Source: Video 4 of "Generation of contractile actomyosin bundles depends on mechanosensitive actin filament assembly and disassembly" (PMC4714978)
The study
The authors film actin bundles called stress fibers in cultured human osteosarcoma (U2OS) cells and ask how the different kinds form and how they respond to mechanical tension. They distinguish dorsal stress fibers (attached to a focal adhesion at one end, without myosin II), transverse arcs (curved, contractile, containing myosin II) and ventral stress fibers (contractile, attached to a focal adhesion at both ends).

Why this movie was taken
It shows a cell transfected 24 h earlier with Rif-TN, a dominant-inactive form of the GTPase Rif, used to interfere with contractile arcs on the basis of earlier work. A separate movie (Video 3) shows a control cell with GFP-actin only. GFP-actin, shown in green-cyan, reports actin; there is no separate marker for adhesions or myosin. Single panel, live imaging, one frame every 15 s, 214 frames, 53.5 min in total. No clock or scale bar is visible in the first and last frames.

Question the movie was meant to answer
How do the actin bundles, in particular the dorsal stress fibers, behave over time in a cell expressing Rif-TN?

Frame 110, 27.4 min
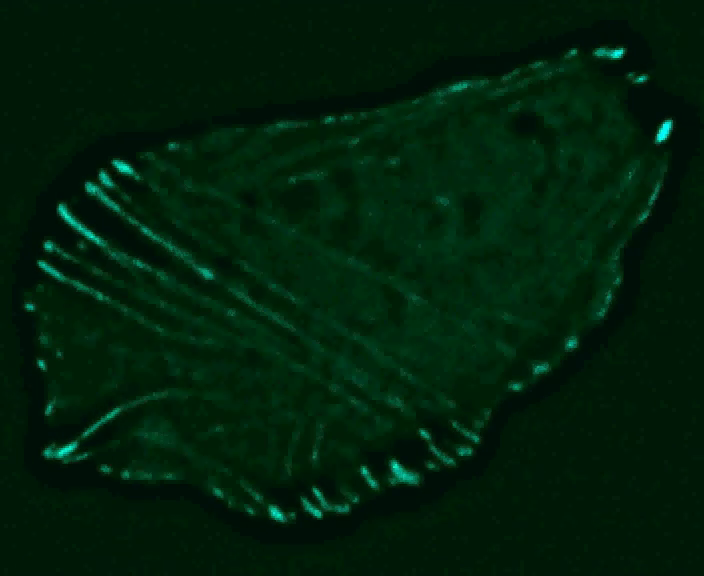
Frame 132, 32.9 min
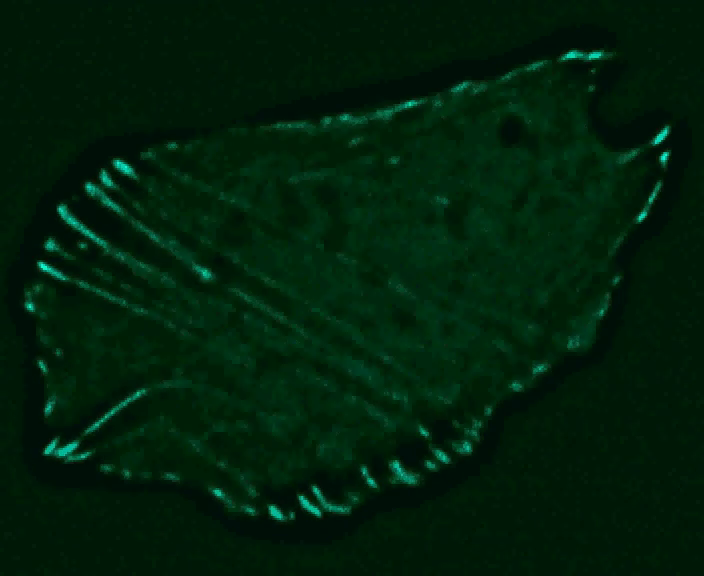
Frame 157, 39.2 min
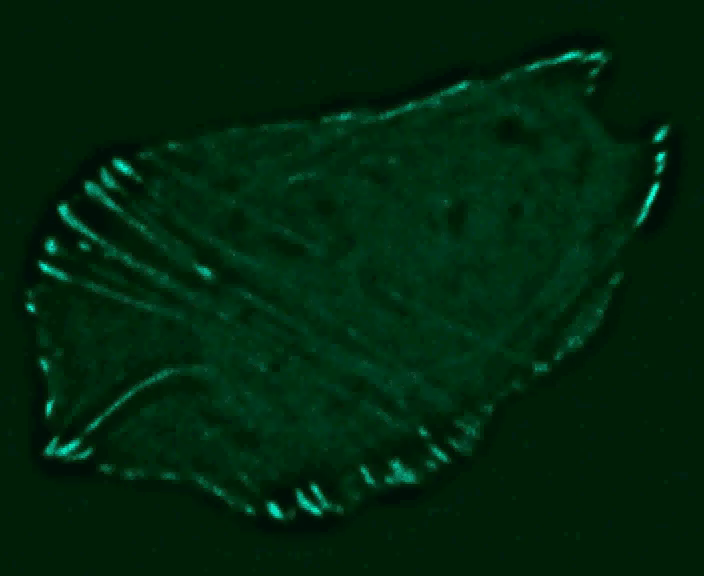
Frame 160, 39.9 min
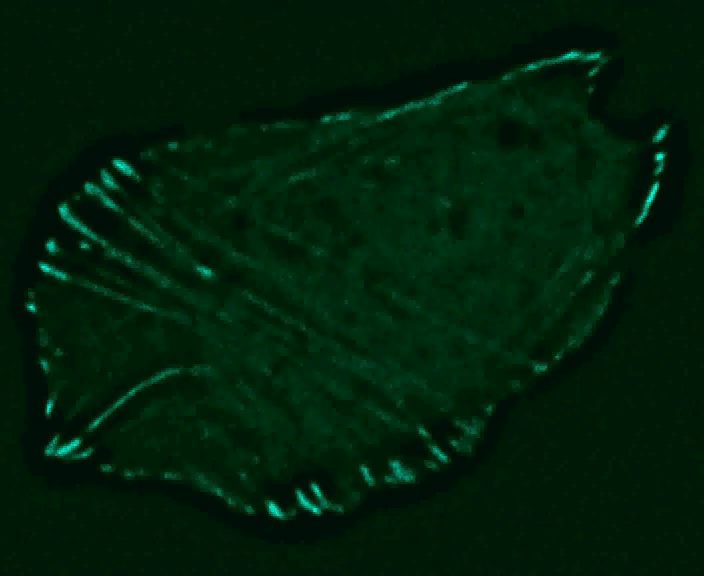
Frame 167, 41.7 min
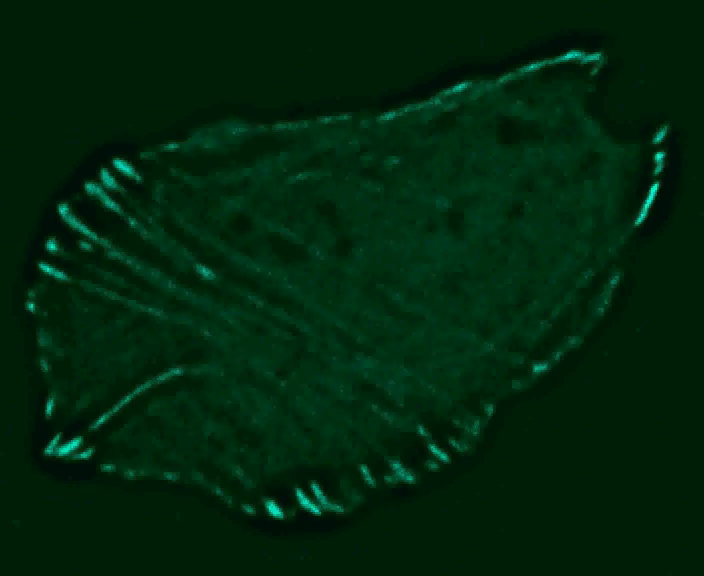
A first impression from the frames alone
A pulse of dense actin leaves a persistent anchor as a discrete segment, like a natural pulse-chase. Seen: from about 22 to 40 min a dense segment lengthens inward from the corner anchor. From about 42 min a dim gap opens beside the anchor. Both ends of the segment then move inward while its length stays roughly constant and it dims. The anchor actin itself does not vanish; it remains compact and strong as the gap widens. Known: dorsal fibers elongate by assembly at adhesions. Inference: assembly at one adhesion may switch on for about 20 min and then off, or to a much sparser mode, without loss of the adhesion. If so, dorsal fiber growth is episodic and actin delivery is separable from adhesion persistence. Alternatives are local disassembly, breakage of the outer shaft, or the gap rising out of focus.

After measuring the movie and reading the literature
Growing actin cable departs, leaving its anchor behind
In one cell with impaired contractile arcs, one anchor point fed dense actin into a cable for a limited time and then tapered off, so that the cable drifted inward as a separate, dimming piece while the bright anchor stayed in place.

What is missing comes first: there is no marked actin, adhesion marker, myosin label or z-stack, so no statement about assembly switching at the adhesion is tested here. The full sequence was measured in one fibre of three scored, in one cell.

Dorsal stress fibres grow at a focal adhesion while older actin flows inward. Blocking contractile arcs with Rif-TN is said to make them elongate without stopping. The lower-corner fibre of Video 4 does something else. It carries sparse moving material until about frame 75. Output beside the anchor then rises two- to threefold, and the front of the dense stretch advances at 1.4 pixels per frame, like speckles behind it (1.33-1.5). From about frame 110 output tapers, reaching background by frame 185. The rear border moves inward at 0.81 pixels per frame on average, and the internal speckles at 0.6-0.9, later 1.25. The anchor keeps its actin, apart from bleaching.

Moving speckles argue against pure rear disassembly, and their slowing as the gap opens argues against an elastic snap. A falling supply from a lasting anchor fits best, but not cleanly. Rear border and speckles agree within error in three of six time windows at best; the leading end falls behind the speckles late; the rod shortens and loses about half its contrast. Some dissolution therefore takes part. The first reading should also be corrected from a switch to a taper.

Deconvolution leaves a dark band beside bright anchors, which exaggerates the early gap and could hide a thin thread. A faint new fibre from another prong of the same anchor means that output may have been redirected. Slow slip at the adhesion is also open.

In the same cell, lower fan 2 leaves its lasting anchor at about 0.3 pixels per frame, near its speckles' 0.25. Lower fan 1 fades without a receding border, which speaks against one rule for all fibres. In the control movie, the one well-anchored fibre measured shows no gap, and a drifting rod is ambiguous. No effect of Rif-TN can be claimed from one cell each.

The source paper reports flow from adhesions, a resident actin pool, tension-dependent stopping and loss of central fibres whose adhesions shrink. Departure from a persistent anchor was not found there or in the papers opened. 'Elongate throughout' does not hold for these three fibres. With all its parts known, this is a new case of a known kind.

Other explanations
(1) Disassembly from the rear as main cause: about 15%. Against: speckles move too. For: the edge outruns them at fr 190-205 (1.4-1.5 against 0.92), the material dims twofold, and fan 1's edge stays at r34-39 while it fades. As a contributor it is likely.
(2) Breakage or slip at the adhesion, with the inner network pulling the rod in: about 15%. No recoil is seen, but slow slip is not excluded and no myosin label shows what pulls.
(3) Dense near part out of focus or hidden by the deconvolution undershoot: about 10%. A dark band at r20-30 exists in all frames and is part of the visible gap, but the rear border reaches r86. Without z data a tilt cannot be ruled out; a thin thread is possible (fr 203-214, r36-60: fibre angle 30, flank about 22).
(4) Output redirected: a faint new fibre grows from the upper prong of the same anchor after about fr 180. Not excluded; it overlaps with the main explanation, since the prongs were not measured separately.
(5) Pure bleaching or display scaling: rejected.

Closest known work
Nearest: PMC4714978 (source, opened). Same: dorsal fibres grow from adhesions, marked actin flows inward, a separate actin pool stays at the adhesion, growth can be stopped by tension, some dorsal fibres disassemble. Left as new: a bout of dense output followed by departure of the bundle from an anchor whose actin persists, in a Rif-TN cell.
PMC8610420 (opened, keyword passages): treadmilling stress fibres in fly tissue with stationary front adhesions; those fibres add adhesions along their length rather than leaving one.
PMC3312244 (opened, keyword passages): review of processive elongation from adhesions; no such episode in the passages read.
PMC3726642 (opened, keyword passages): U2OS adhesion growth with radial fibres and actin flow; no release described in the passages read.
PMC12642665 (opened, keyword passages): model in which renewed actin flow disassembles mature adhesions; here the anchor survives.
From memory, untested: Endlich et al. 2007 on stress fibres moving away from focal adhesions; search 35 did not return it, and it may cover part of what is left as new.

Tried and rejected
The first leading-edge tracker jumped to the older sparse fibre before about fr 105 and was replaced by a step tracker in a corridor, which presupposes a roughly steady advance. Speckle correlation in windows including a stationary proximal blob gave near-zero speeds for fr 110-145; the windows further in are used, but this is a choice made after seeing the result. Fixed-line kymographs of four upper-left fibres were confounded by sideways movement; they show flowing streaks but no scorable release. The first lower-fan lines were misplaced. Curvature was too noisy to claim that the rod straightened. That the whole gap is a deconvolution halo was rejected because the gap outgrows the fixed dark band. Micrometre rates were not attempted.

